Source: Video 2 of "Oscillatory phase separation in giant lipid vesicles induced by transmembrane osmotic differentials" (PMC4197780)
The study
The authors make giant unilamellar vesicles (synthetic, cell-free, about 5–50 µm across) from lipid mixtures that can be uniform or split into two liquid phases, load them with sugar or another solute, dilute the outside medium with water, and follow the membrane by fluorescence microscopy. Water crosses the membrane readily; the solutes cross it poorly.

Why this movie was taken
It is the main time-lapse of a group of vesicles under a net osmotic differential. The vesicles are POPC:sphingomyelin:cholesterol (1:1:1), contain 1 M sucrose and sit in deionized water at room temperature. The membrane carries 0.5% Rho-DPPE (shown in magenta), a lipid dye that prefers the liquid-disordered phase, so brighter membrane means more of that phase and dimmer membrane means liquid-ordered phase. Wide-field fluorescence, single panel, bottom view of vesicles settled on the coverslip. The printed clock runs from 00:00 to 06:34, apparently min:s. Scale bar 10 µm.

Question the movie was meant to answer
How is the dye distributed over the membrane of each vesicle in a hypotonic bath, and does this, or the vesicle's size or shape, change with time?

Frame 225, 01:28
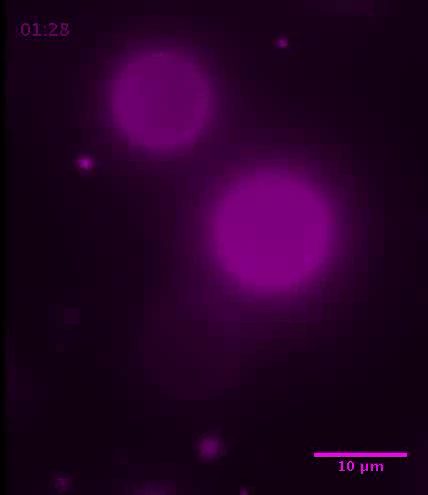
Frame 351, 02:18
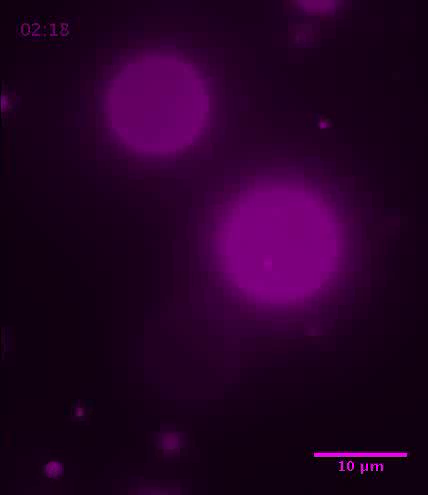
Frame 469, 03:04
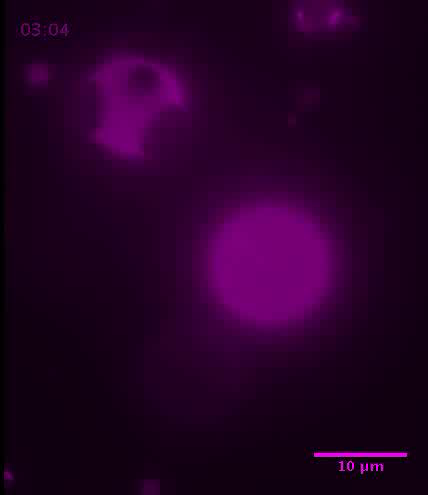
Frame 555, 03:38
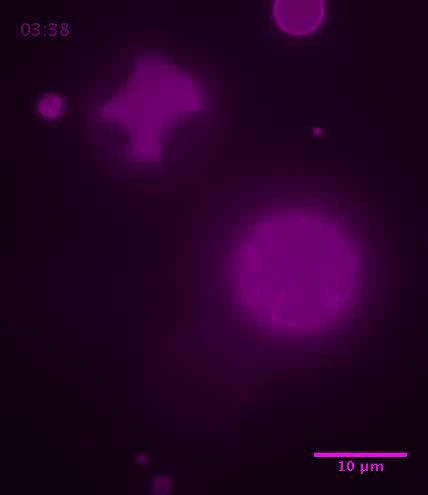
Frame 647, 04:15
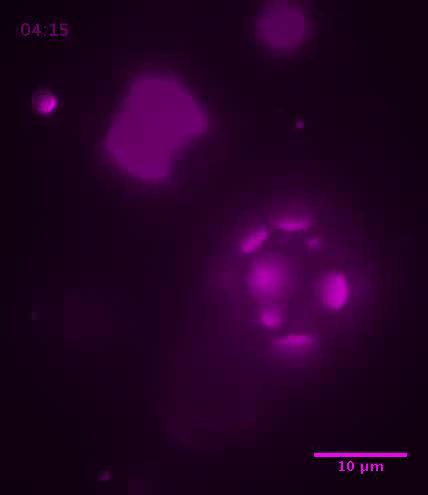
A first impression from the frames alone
The vesicle seems to widen to about the same diameter twice, each time just before demixing. Seen: the evenly labelled outline looks a few percent wider late in each mixed period (around 02:18-02:38 and 06:00-06:22) than early (around 01:28 and 05:22). Both maxima look alike, and each precedes demixing (about 02:40 and 06:31). The notes treat the first rise as marginal and the second as the clearest. Two similar rises look like a sawtooth. Inference: the bilayer demixes at a repeatable area threshold rather than after a fixed time. The values are by eye and close to the focus-blur limit.

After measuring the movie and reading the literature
Vesicle widens slightly before two domain onsets
The smaller vesicle widens by about two to three percent before two of its three changes from even to patchy dye and reaches nearly the same size both times; this is the swelling between bursts that the paper already describes, and this movie cannot show whether size or elapsed time sets the moment.

The area-threshold reading cannot be tested in this vesicle: its two mixed periods last about equally long, so equal sizes and equal times go together. The movie also views vesicles from below in wide field, so a 2-3% rise (about 0.1-0.2 micrometre in radius) is marginal, and I could not simulate true axial defocus.

What is seen: the smaller vesicle's outline widens in both recorded mixed periods, from 51.6±0.3 to 52.5±0.2 pixels and from about 51 to 52.7-53.0. Sector diameters, independent of the fitted centre, end 2.4% and 3.1% larger, though neither rise is monotonic. The two maxima agree within 1%. But before the first demixing in the movie it is 1.4-2.5% smaller, so two of three sizes agree. The edge also sharpens during both rises, and adjusting for edge width removes the first rise but not the second. Artificial blur, however, leaves the half-maximum radius unchanged, while shrinking an image changes both radius and edge width. A dim patch at the rim may exaggerate the start of the second rise.

The larger vesicle's mixed periods last 189 and 87 seconds, which argues against a fixed interval in that one vesicle. Its size is no help: two edge measures disagree on whether its pre-demixing radii match.

Video 6, at the equator and with another lipid mixture, is cleaner. Two vesicles trace a sawtooth of about 4% and snap back at each burst. Domains precede 6 of 7 bursts. They return at 153.45-153.8 pixels in the large vesicle (three onsets, one in an incomplete cycle) and 89.42-89.51 in the middle one (three onsets), while burst radii spread about 0.6%. Yet the large vesicle's onset radii drift by more than their fit error, and its delays after bursting (127, 132 frames) are as regular as its sizes. Only the middle vesicle's delays (117-130) vary more than its size, with noisy tracking. Video 7's lower vesicle repeats its size in two of three onsets, with changing focus.

The source paper already reports the size cycle: Figure 4B shows 3%, with domains at the maximum. I found no onset radius or size-versus-time comparison in what I read; parts of the text and several other figures were not opened. Osmotic tension shifting the miscibility boundary is known. What remains is a small unreported regularity in two Video 6 vesicles, whose cause is untested.

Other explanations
(a) Focus change as main cause of the apparent rises, ~20%. For: sharpening accompanies both, the first rise vanishes after adjustment, outer foot static in the first. Against: blur calibration; larger vesicle in frames 225-402 has steady width and no rise (-0.1±0.5 px/100 s). Axial defocus of S alone not excluded.
(b) Dim ordered patch at the rim lowering the early second-period radius, ~25% as a contributor. Visible to ~frame 795; but growth continues to 890-950 in all sectors.
(c) Fixed delay after bursting sets demixing, ~25%. Not excluded in S or in the large Video 6 vesicle; against it, 189 s versus 87 s in the larger vesicle here.
(d) Equality of the two maxima is chance, ~35%: only two events agree, the third differs.
(e) Bleaching, <5%: fading is monotonic while the radius falls and rises, and levels are local.

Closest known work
Nearest: PMC4197780 (opened), the source. Same: ~3% size cycle locked to domains, lengthening period. Left as new: only the comparison of onset sizes between cycles.
PMC10223986 (opened, passages): review; hypotonic tension induces phase separation and raises miscibility temperature. A tension-set boundary is thus known; it does not (in passages read) follow radius over repeated bursts.
PMC9415386 (opened, passages): swelling promotes domains and raises line tension; no repeated cycles in passages read.
PMC9040846, PMC10859933: title and opening only; rupture kinetics, and cycles of opposite osmotic stress.
Searches (29, 30, 32-35, 39) reach only open PubMed Central titles/abstracts; the physics literature on swell-burst cycles was not reached, so absence from print is not shown.

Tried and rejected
A check tracking began from a wrong centre; replaced in a check. Error-function radius unstable in both, not used. Width-covariate regression kept and reported but down-weighted, because scaling alone changes width. First Video 6/7 run returned nothing; rewritten. Video 7 upper vesicle could not be fitted (residual 7-10 px). Demixed frames of the main movie not used for radius, because dim domains cut the outline. My first draft counted four complete Video 6 cycles; the correct count is five (two large, three middle).

